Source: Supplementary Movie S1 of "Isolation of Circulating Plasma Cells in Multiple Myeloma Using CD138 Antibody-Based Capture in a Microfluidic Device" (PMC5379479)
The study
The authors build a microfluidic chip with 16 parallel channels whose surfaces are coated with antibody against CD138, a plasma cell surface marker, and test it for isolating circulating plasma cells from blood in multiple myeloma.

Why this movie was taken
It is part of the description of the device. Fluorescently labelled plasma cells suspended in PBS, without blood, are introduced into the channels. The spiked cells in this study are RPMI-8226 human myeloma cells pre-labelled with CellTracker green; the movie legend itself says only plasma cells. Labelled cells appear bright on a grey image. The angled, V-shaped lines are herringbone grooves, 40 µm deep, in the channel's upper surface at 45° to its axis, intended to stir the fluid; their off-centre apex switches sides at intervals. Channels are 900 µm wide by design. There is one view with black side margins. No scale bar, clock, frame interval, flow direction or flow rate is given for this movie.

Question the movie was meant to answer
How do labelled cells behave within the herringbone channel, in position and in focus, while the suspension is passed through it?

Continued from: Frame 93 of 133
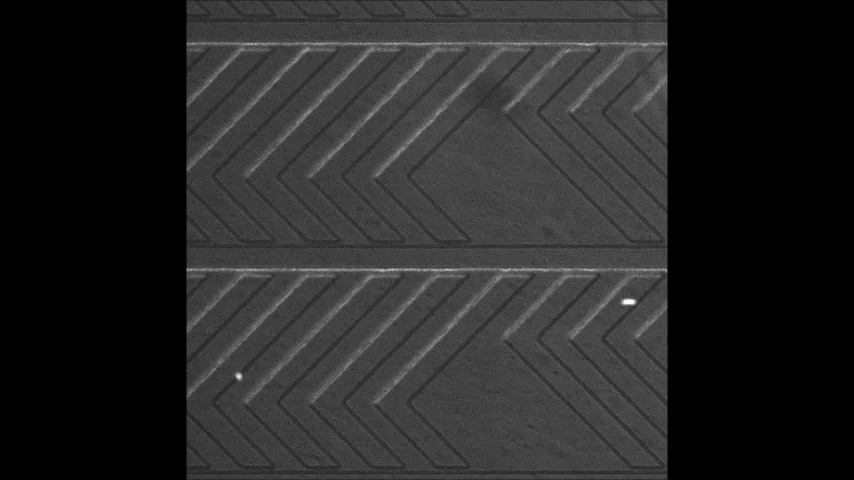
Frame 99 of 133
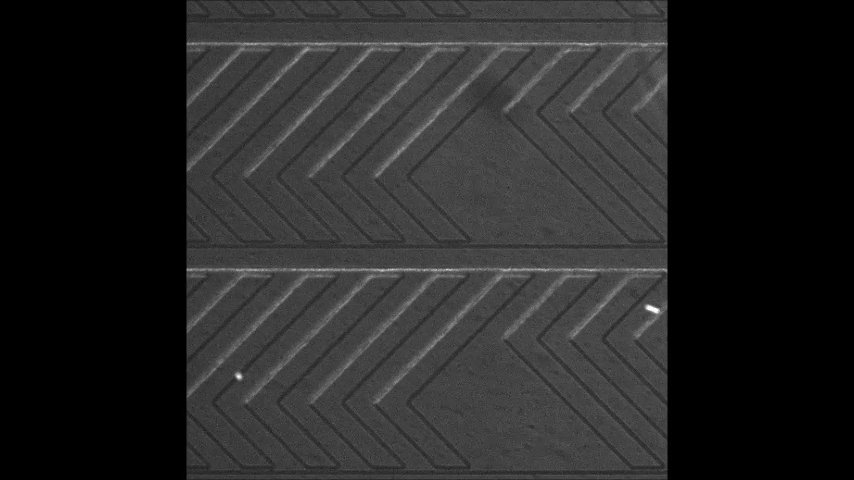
The second short groove arm has released the bright cell or doublet, and it is now passing beneath the next ridge. Over about 105 µm along the channel, the cell moved roughly 30 µm away from the side wall, and its leading end almost meets the third short arm's upstream edge. This is its fourth inward swing at a fourth ridge, further supporting local deflection of fluid crossing these oblique ridges.

The net direction is now clearer: the cell lies about 170 µm from the wall, compared with 140–150 µm over the last groove and roughly 120 µm at the end of the first short arm. The rotating current therefore no longer holds it near the wall. Weak pull from the short arms or nearby return flow could explain this; the path alone cannot separate them.

Its axis has tilted inward along its course, as motion blur predicts. Its steady pace and unchanged focus show no sign of capture or descent. The smaller cell remains held.

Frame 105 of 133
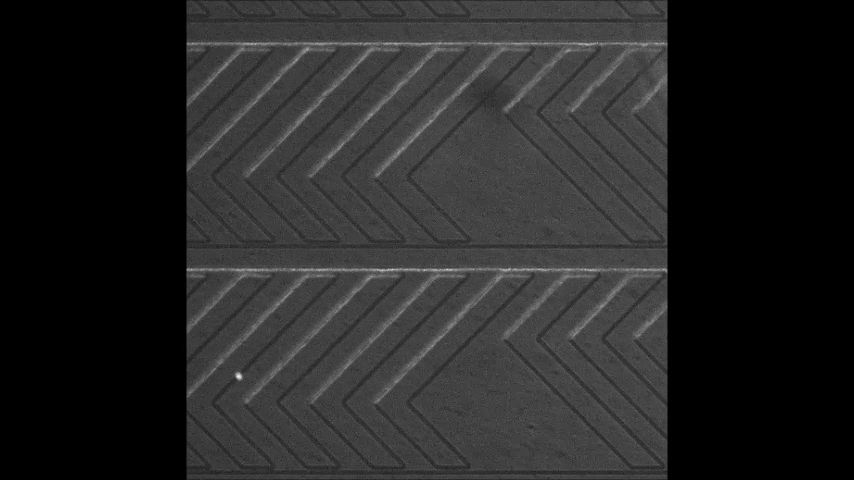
The bright cell or doublet has passed out of view without being captured. It was only about 65 µm from the downstream limit of the view and moving roughly 105 µm per interval, so continued transport explains its disappearance better than lost dye or sudden defocus. Over roughly 1.3 mm it traversed four grooves and was last seen beneath a fourth ridge, with no lasting adhesion, although the herringbone swept it far sideways and brought it close to groove edges. Sideways transport was therefore not sufficient for capture here.

Taken together, its faster travel from the second groove onward and weaker wallward steering favour a path farther below the roof, where fluid moves faster and the grooves steer it less. Its image had also become about a fifth narrower across its path since the first groove, which fits a modest change in depth but does not give its direction. Shorter arms or a change in flow rate could also contribute to the weaker steering and faster pace.

The smaller cell remains held in place, but with no moving labelled cell left, this view no longer shows independently that flow is still loading it.

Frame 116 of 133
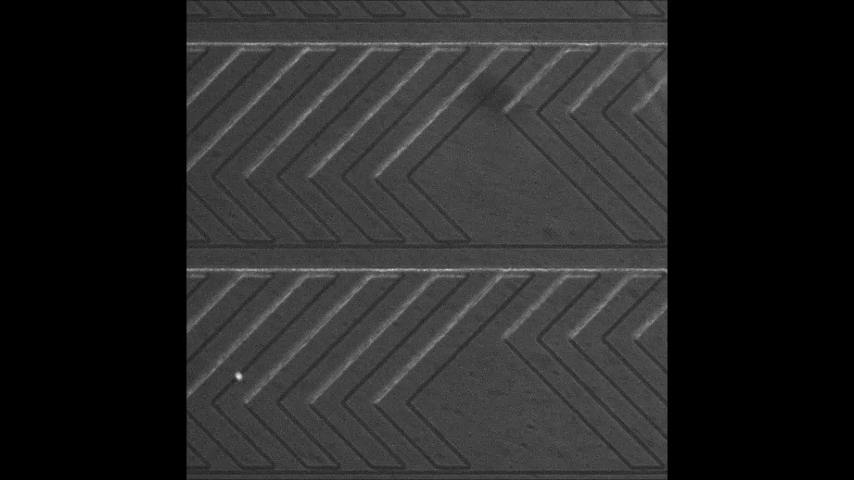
The system did not visibly change. The held cell stays on the downstream edge of its groove without slipping, rolling or changing brightness, and no new labelled cell enters either channel. The suspension is therefore sparse enough to leave gaps between arrivals, or delivery has slowed; without a moving cell, this view cannot separate the two. Continued holding here is weaker evidence for firm attachment than when a neighbour was visibly carried past, and it still does not distinguish CD138 binding from lodging.

The stationary cell also helps in judging size. It appears roughly 30 by 23 µm with no motion to blur it, so glare probably enlarges it, though a doublet is possible. The escaped cell's length tracked its pace closely and would shrink to about 28 µm at rest, so motion blur accounts for its elongation and a doublet is not needed. The two may be similar in size, though the escaped cell was at least three times brighter in total light.

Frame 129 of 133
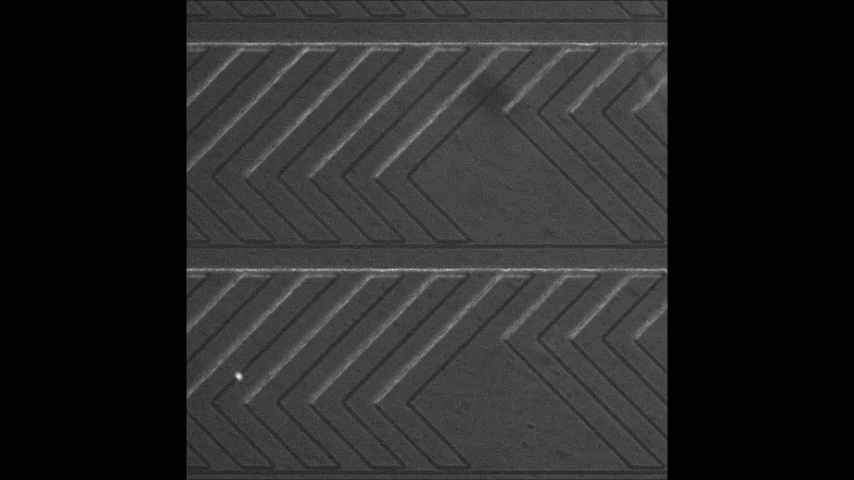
The system did not visibly change. The held cell keeps its place on the downstream edge of its groove, with no slip, roll, or loss of brightness, so its attachment or lodging remains stable. Its steady CellTracker-type signal, if that is the dye, also fits a cell that keeps its cytoplasm, with no sign of rupture, though it says nothing about CD138.

No further labelled cell has entered either channel, so this view still cannot show whether fluid is moving past the held cell.

The two cells therefore leave a limited comparison: one was already held when the movie began, so its arrest was never seen, while the other was repeatedly steered close to the groove edges and carried on. Groove-guided transport is well supported by the moving cell's path, but one held and one lost cannot indicate capture efficiency. Testing whether CD138 holds the stationary cell would need a control surface without the antibody.

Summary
The chip is designed to catch plasma cells when CD138 on their surface meets immobilised antibody, so herringbone grooves must first bring cells to a surface. No time scale is given, so times are frame numbers; new exposures come evenly, about every six frames. One labelled cell was already held on a groove's downstream edge at frame 1 and stayed there through frame 129. A brighter cell rode the first groove about 230 µm toward the side wall (frames 1–30), slowed to little more than half its pace at the groove edge (36), and passed beneath the ridge slightly inward without stopping (47). A second groove drew it wallward again, faster than the first (53–65). Beyond the apex switch, short arms steered it only weakly and each ridge swung it inward (70–99), so it drifted slowly away from the wall. It had left by frame 105, uncaptured, and no other labelled cell appeared. Groove currents thus moved this cell sideways repeatedly, but that was not sufficient for lasting adhesion.

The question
The movie answers this partly. For position, the answer is clear for one cell: it followed the groove obliquely (frames 1–30), moved inward beneath ridges (36–47, 65–70, 82–88, 93–99), and was turned wallward again in grooves, strongly in the second (53–65) and weakly in a short arm (88–93). Its elongation tracked its pace and course closely, so it is motion blur and not a change in focus. The authors' legend says this cell changes position in depth as well. The support here is indirect: it crossed beneath solid ridges, later travelled faster with weaker steering, and its image became about a fifth narrower across its path, without showing which way it moved. It never blurred and sharpened as obviously as a passing cell does in the authors' movie of unprocessed blood. The other cell kept position and focus throughout. Two cells, without known flow rate or timing, cannot show typical behaviour, full vertical mixing or CD138-specific capture.

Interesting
The held cell resisted displacement while its neighbour was carried past. The legend calls it captured; the cause could be CD138 binding, nonspecific sticking or lodging at the groove edge. Its arrest is nearly certain, its cause unknown. Compare antibody, isotype-control and CD138-blocked channels, then raise the flow stepwise to measure detachment.

The moving cell met the first groove edge closely and slowed around frames 30–47, then escaped. Slow fluid near the roof or a brief bond that failed under flow could explain this. The slowing began before the edge and the cell then moved in even steps, so I favour slow fluid, with moderate confidence. Confocal or high-speed tracking, with and without CD138 blocking, would separate them.

The moving cell gave at least three times the held cell's total light, yet its length at rest would be close to the held cell's, about 30 µm including glare. It may carry more dye or be a thicker cell; a doublet is not needed but not excluded. I am confident that they differ in brightness, but not why. It matters because size can alter a cell's path and the drag on a bond. A nuclear stain, brightfield imaging and CD138 staining would show cell number and whether CD138 level predicts capture.

